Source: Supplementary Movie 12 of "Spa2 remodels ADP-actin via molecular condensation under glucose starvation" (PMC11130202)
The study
The authors ask how actin-binding proteins act on actin in different nucleotide states, in connection with energy starvation in budding yeast. One protein they test is Spa2, a polarisome scaffold, using purified fragments of it.

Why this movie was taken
It is a cell-free assay filmed by total internal reflection fluorescence (TIRF) microscopy, which images fluorescence close to the coverslip. Each reaction has 3 µM ADP-actin monomer (actin purified from rabbit skeletal muscle; 10% labelled with Oregon Green 488, shown in grey, and 0.5% with biotin; the coverslip is treated with streptavidin). Four panels, left to right: ADP-actin alone; plus Spa2(1-535); plus Spa2(281-535); plus Spa2(1-281), each fragment at 10 nM and not itself stated to be labelled. Residues 1-281 are the intrinsically disordered region. The printed clock (min:s) runs from 00:00 to 10:00, one frame every 5 s, at room temperature. Scale bar 2 µm by the movie description (the matching figure legend says 5 µm).

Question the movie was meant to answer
Does any of the Spa2 fragments change the number of ADP-actin filaments or how fast they elongate, compared with actin alone?

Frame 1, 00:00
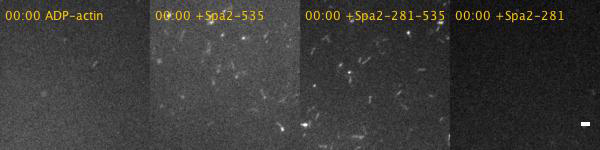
Actin monomers carrying ADP are deciding here whether to form filaments at all. Assembly starts when two or three subunits form an unstable nucleus, which then elongates mainly from its barbed end. In other work ADP-actin binds ends more slowly and leaves faster than ATP-actin, with a critical concentration near 2 µM, so 3 µM leaves only a small excess to drive nucleation and growth. Sparse biotinylated subunits let streptavidin hold filaments at the coverslip, where TIRF detects them. In yeast, Spa2 scaffolds the polarisome at sites of polarized growth. The experiment asks whether its fragments, at roughly one per 300 actins, create more filaments, change how fast ends grow, or both.

The reactions already differ. Actin alone shows about one clear short filament, and Spa2(1-281), the disordered region, almost none. With Spa2(1-535) or Spa2(281-535), dozens of short filaments and bright spots are present; the close-up shows separate rods pointing in different directions. This suggests that residues 281-535 are enough to promote nucleation, probably by stabilizing early actin oligomers. However, assembly began before clock zero, and unequal delay after mixing or better capture at the surface could contribute. The bright spots could be very short filaments, clusters or aggregates. One frame says nothing yet about elongation rate.

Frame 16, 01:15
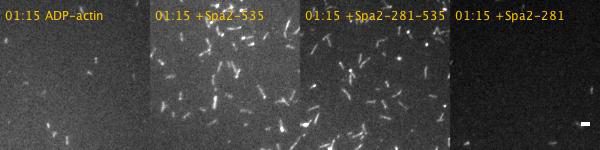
ADP-actin has now moved into slow elongation with continued nucleation in all four reactions, but the large gap in filament number remains. With Spa2(1-535) or Spa2(281-535), filaments held in place lengthen by roughly a third in 75 s, near a quarter of the scale bar per minute, while others appear between them. The sharp brightening in the first 10 s occurs in all four reactions, most obviously with Spa2(1-535); it is too abrupt and uniform for polymerization and probably reflects focus settling.

Actin alone goes from about one filament to a handful of short ones or spots, and Spa2(1-281) reaches only a few. Both can therefore polymerize and be captured, which argues against a complete failure of either step, though differences in capture efficiency or starting time remain possible. Residues 281-535 still look sufficient to raise filament number; the sparse reactions hold too few filaments to compare elongation rates.

With Spa2(1-535), one unusually bright, thick rod changes orientation repeatedly, so it is loosely held. It could be a small bundle, whereas filaments meeting at angles may simply have landed together. A very bright cluster reaches the surface by 00:15, shifts toward a group of filaments by 00:55 and is gone by 01:15, so it was never firmly held. With Spa2(281-535), a bright spot stays in place while a short filament lengthens outward from beside it, as expected if the spot holds or seeds that filament.

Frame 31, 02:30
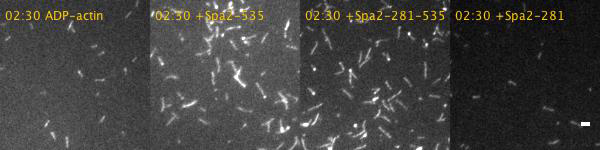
New ADP-actin filaments are now joining the two sparse reactions at similar rates: actin alone goes from about half a dozen to fifteen or so, and Spa2(1-281) from about four to fifteen. Both still trail Spa2(1-535) and Spa2(281-535), where total filament length also rises by roughly a half to two thirds, through growth of existing filaments and new arrivals, the latter most clearly with Spa2(281-535). The gap is therefore narrowing in ratio but persists. An earlier start or better capture could still contribute. Well-held filaments with the active fragments keep lengthening at about a quarter of the scale bar per minute; this is the pace seen before, so residues 281-535 are marked out so far by filament number. Spa2(1-281) shows no gain over actin alone.

With Spa2(1-535), a bright rod, probably the one noted earlier, shifts position and bends, touches an anchored filament by 01:50, lets go within 5 s, and then meets it again end to end at about 02:05-02:10 and 02:25-02:30, swinging between contacts. Spa2 could be linking them, but on-and-off contact fits a nearby biotin-streptavidin tether or chance meeting at least as well. A second bright rod appears nearby by 01:55, too abruptly for growth, so it probably landed preassembled from solution, possibly as a bundle.

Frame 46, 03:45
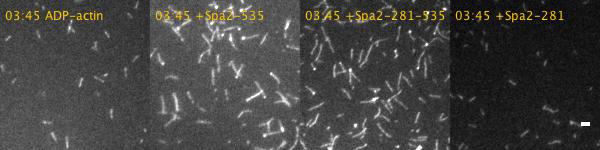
ADP-actin is still nucleating in the two sparse reactions, while residues 281-535 maintain their early lead. Actin alone gains about five short filaments or spots in 75 s and Spa2(1-281) about a dozen, many faint, so the disordered region still does not give the early excess, but it does not suppress assembly either. Filaments held in place lengthen from one end while the other end stays put, typically by a tenth to a quarter in this interval and at up to about a quarter of the scale bar per minute. That is net addition at a single fast-growing end, presumably the barbed end. Not all continue: one filament with Spa2(281-535) that had been growing stops by about 03:40 and holds its length.

The end-to-end joint with Spa2(1-535) does not last: the bright rod leaves the anchored filament within 10 s and pivots at a new site nearby. This weakens the case for a stable Spa2 crosslink and favours a weak or chance contact. The second bright rod also swings, as expected for a filament held at few points.

Some bright spots stay at filament ends. With Spa2(1-535), one anchored filament carries such a spot at its fixed end and has grown only from the opposite end. The spot could be an actin cluster that seeded the filament or stuck to its slow end; unlabelled Spa2 cannot be located.

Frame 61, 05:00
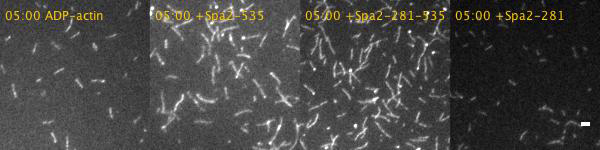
ADP-actin is still assembling, and the main difference between reactions remains one of filament number. Actin alone and Spa2(1-281) each gain roughly five short, often faint filaments, while Spa2(1-535) and Spa2(281-535) keep their large lead. Anchored filaments divide into two kinds: some go on lengthening from one end at about a fifth of the scale bar per minute, in actin alone and with Spa2(1-281) as well as with the active fragments, while others no longer lengthen. A similar pace in all four reactions argues that residues 281-535 act mainly on how many filaments form or are caught. The stalled ends may be held against the surface or paused; in other TIRF work filament ends also pause (PMC4375888).

Weak tethering is clearer here. With Spa2(1-535), one bright rod pivots and bends about its contact with an anchored filament, lets go between 04:20 and 04:35, drifts away with little change in length, and meets a second anchored filament by its end at 04:50-04:55 before separating again. The other bright rod keeps its upper end in place while its lower part swings. This repeated release argues against a durable Spa2 crosslink, though a transient one is possible.

Nearby, a short filament appears almost fully formed by 04:10. It probably landed from solution, so surface counts combine nucleation with capture.

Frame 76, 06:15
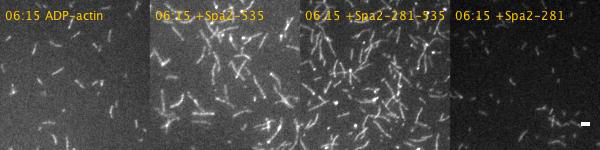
ADP-actin filaments are still elongating, even though the movement of loosely held filaments is the more conspicuous change. Selected anchored filaments in all four reactions lengthen from one end at about a sixth to a third of the scale bar per minute, beside others that have stopped. Growth adds about a fifth to total filament length in actin alone and with Spa2(1-281), with few new filaments. Spa2(1-535) and Spa2(281-535) keep their lead in number, and their growing filaments are not clearly faster.

With Spa2(1-535), one bright rod moves onto the lower part of an anchored filament by 05:10 and is still touching it at 06:15. It meets the filament by its middle, then near one end, lies almost in line with it at 05:50, and finally swings across its tip. This longer association softens the case against crosslinking, but the shifting contact suggests weak, renewable binding or nearby surface tethers rather than one fixed joint. The other bright rod holds its upper end while its lower part swings and bends, as expected for partial tethering.

A short bright rod also reorients and changes place without obvious growth, ending against a spot-tipped filament at 06:15. It was probably preassembled, so surface counts still include capture.

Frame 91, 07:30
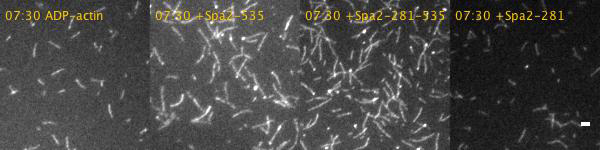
ADP-actin is still polymerizing while ready-made filaments and clusters reach the surface. Many anchored filaments go on lengthening from one end at about a tenth to a third of the scale bar per minute, and with Spa2(1-281) a newly visible spot extends into a rod at the fast end of that range, so free actin still supports growth and older filaments that have stopped are stalled individually. Actin alone changes little in number; Spa2(1-281) gains about five objects and roughly a quarter in total length. Residues 281-535 still stand out by filament number, not by a clear effect on elongation.

With Spa2(1-535), a full-length filament appears beside a group of crossing filaments by 06:40, lies against it by 06:50 and remains there at 07:30, shifting its angle. This is capture, not growth. Spa2 could be bridging the filaments, but nearby streptavidin tethers would also hold it. The bright rod seen crossing an anchored filament's tip has turned by 06:30 and then largely keeps its angle, so this contact is lasting longer.

Very bright spots land on or beside existing filaments with both active fragments. With Spa2(1-535), one lands on the side of an anchored filament by 06:50 and stays to 07:30, while another is present at 07:20 but gone within 10 s. These are probably actin clusters, some firmly attached and some not; late arrival means such spots need not mark where filaments nucleated.

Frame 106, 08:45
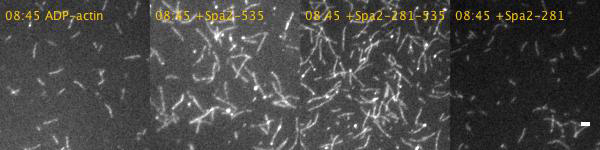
Capture of ready-made ADP-actin filaments is now more conspicuous than elongation, but elongation continues in part of the population. One anchored filament with Spa2(1-535), one with Spa2(281-535), two with actin alone and a young one with Spa2(1-281) still lengthen, at about a tenth to a fifth of the scale bar per minute, while other filaments in the same fields have stopped.

With Spa2(1-535), a hooked filament appears almost full length by 08:00, meeting the end of an anchored filament nearly at a right angle with a bright spot at the joint, and it keeps this arrangement through 08:45. The angle argues against simple end-to-end annealing, which should give a continuous filament. A very bright cluster lands nearby by 08:10, and by 08:20 a second filament spans from the tip of the loosely held bright rod to this cluster, close to two other filaments. Filament and cluster remain in contact while shifting slightly. These contacts outlast most earlier ones, so weak crosslinking by Spa2 or sticky actin clusters is plausible. Shared streptavidin tethers and chance crowding remain alternatives.

Actin alone also gains a filament, already long when first seen by 08:10 and still swinging until about 08:20, so capture does not require Spa2. It and Spa2(1-281) change little in number, though total filament length with Spa2(1-281) rises by about a quarter, partly where filaments pile up and cross. The effect of residues 281-535 remains one of filament number.

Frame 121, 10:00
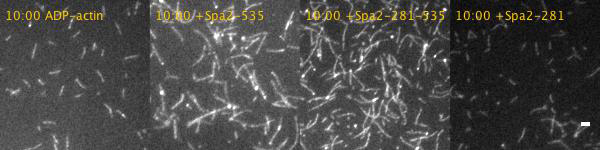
ADP-actin ends the ten minutes growing more slowly in most filaments followed, though not all have stopped: a filament with Spa2(1-535) has grown from one end since the start and still lengthens, as does a young one with Spa2(1-281), both at about a tenth of the scale bar per minute. Filaments and clusters also keep arriving. Actin alone gains about half a dozen objects and Spa2(1-281) slightly more, ending near 33 and 46, still well below the two active fragments in total filament length.

With Spa2(1-535), a bright cluster lands on an anchored filament by 09:10, shifts along or beside it, and is gone by 09:50, so that contact was transient. A short filament appears by 09:25, bridging two anchored filaments with a bright spot at one junction; by 10:00 it no longer spans the gap and probably lies along one of them. Another filament loses its upper contact and curves around its held lower end. The earlier cluster-filament contact persists, so weak crosslinking remains possible but unproven.

Overall, residues 281-535 are sufficient to raise filament number, most simply by promoting nucleation before clock zero; the disordered region is not required and does not do it alone. Better capture could contribute. Growing filaments in all four reactions lengthen from one end at overlapping rates, so no clear effect on elongation is seen.

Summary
ADP-actin assembles slowly because forming a stable nucleus is difficult and 3 µM lies only slightly above the critical concentration known from other work. Spa2 residues 281-535 probably ease that first step. At 00:00, actin alone shows about one filament and Spa2(1-281) almost none, while Spa2(1-535) and Spa2(281-535) already show about 20 to 30 short filaments and spots. By 02:30, the sparse reactions hold about fifteen each, and the active ones are crowded. All four keep gaining filament to 10:00, when actin alone and Spa2(1-281) hold roughly 33 and 46 objects. In total filament length, the lead of the active fragments over actin alone falls from about 17-fold at 00:15 to about 4-fold for Spa2(1-535) and 5- to 6-fold for Spa2(281-535). Anchored filaments lengthen from one end while the other stays fixed, some for most of the ten minutes, whereas others stop part-way. Surface arrivals add to this: with Spa2(1-535), near full-length filaments appear by 06:40 and 08:00, and actin alone gains one by 08:10. Partly tethered filaments swing, touch neighbours and sometimes let go, as one bright rod does at 04:20-04:35.

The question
Largely yes for number, and no clear effect on speed. Spa2(1-535) and Spa2(281-535) increase filament number over actin alone from 00:00 onward; Spa2(1-281) gives no early excess and only a slightly higher final count. Residues 281-535 are therefore sufficient and the disordered region is not required. In the companion movies with ATP-actin or ADP-Pi-actin, the active fragments show no such head start, so the effect goes with the ADP state. Nucleation is the simplest explanation, but unequal starting delay or better surface capture is not excluded. Growing ends, followed one by one, advance at about 0.1-0.25 scale bars per minute in all four reactions, commonly near 0.2, and the ranges overlap. Too few could be followed to exclude a modest difference, and actin alone was at the slower end. The longer filaments with the active fragments fit an earlier start. The conflicting scale bars make the absolute rate uncertain: about 0.2-0.5 µm per minute with a 2 µm bar, 2.5 times that with 5 µm.

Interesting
First, very bright spots are common with both active fragments and rarer otherwise. Some land late and leave (09:10-09:50), but one lands on a filament by 06:50 and stays to the end. With Spa2(1-535), a filament with a spot at its fixed end grows only from the other end, and with Spa2(281-535) filaments come to radiate from a fixed spot. They may be Spa2-actin clusters that nucleate filaments or hold their slow ends. Confidence: moderate that they are enriched, low on their role. Labelled Spa2 in two-colour TIRF would test this.

Second, with Spa2(1-535), filaments make flexible contacts; some release, while the one formed by 08:20 persists to 10:00. This could be weak crosslinking, but tethers or crowding could mimic it. Confidence: low. Low-speed sedimentation, or tether-free imaging at matched filament density, would help.

Third, the two active fragments start about equal in total filament length, yet Spa2(281-535) ends with about half as much again as Spa2(1-535), so the disordered region might restrain activity. Confidence: low, since these are single fields with different backgrounds. Replicate counts and bulk pyrene-actin assays across doses would test it, and would also separate nucleation from surface capture.

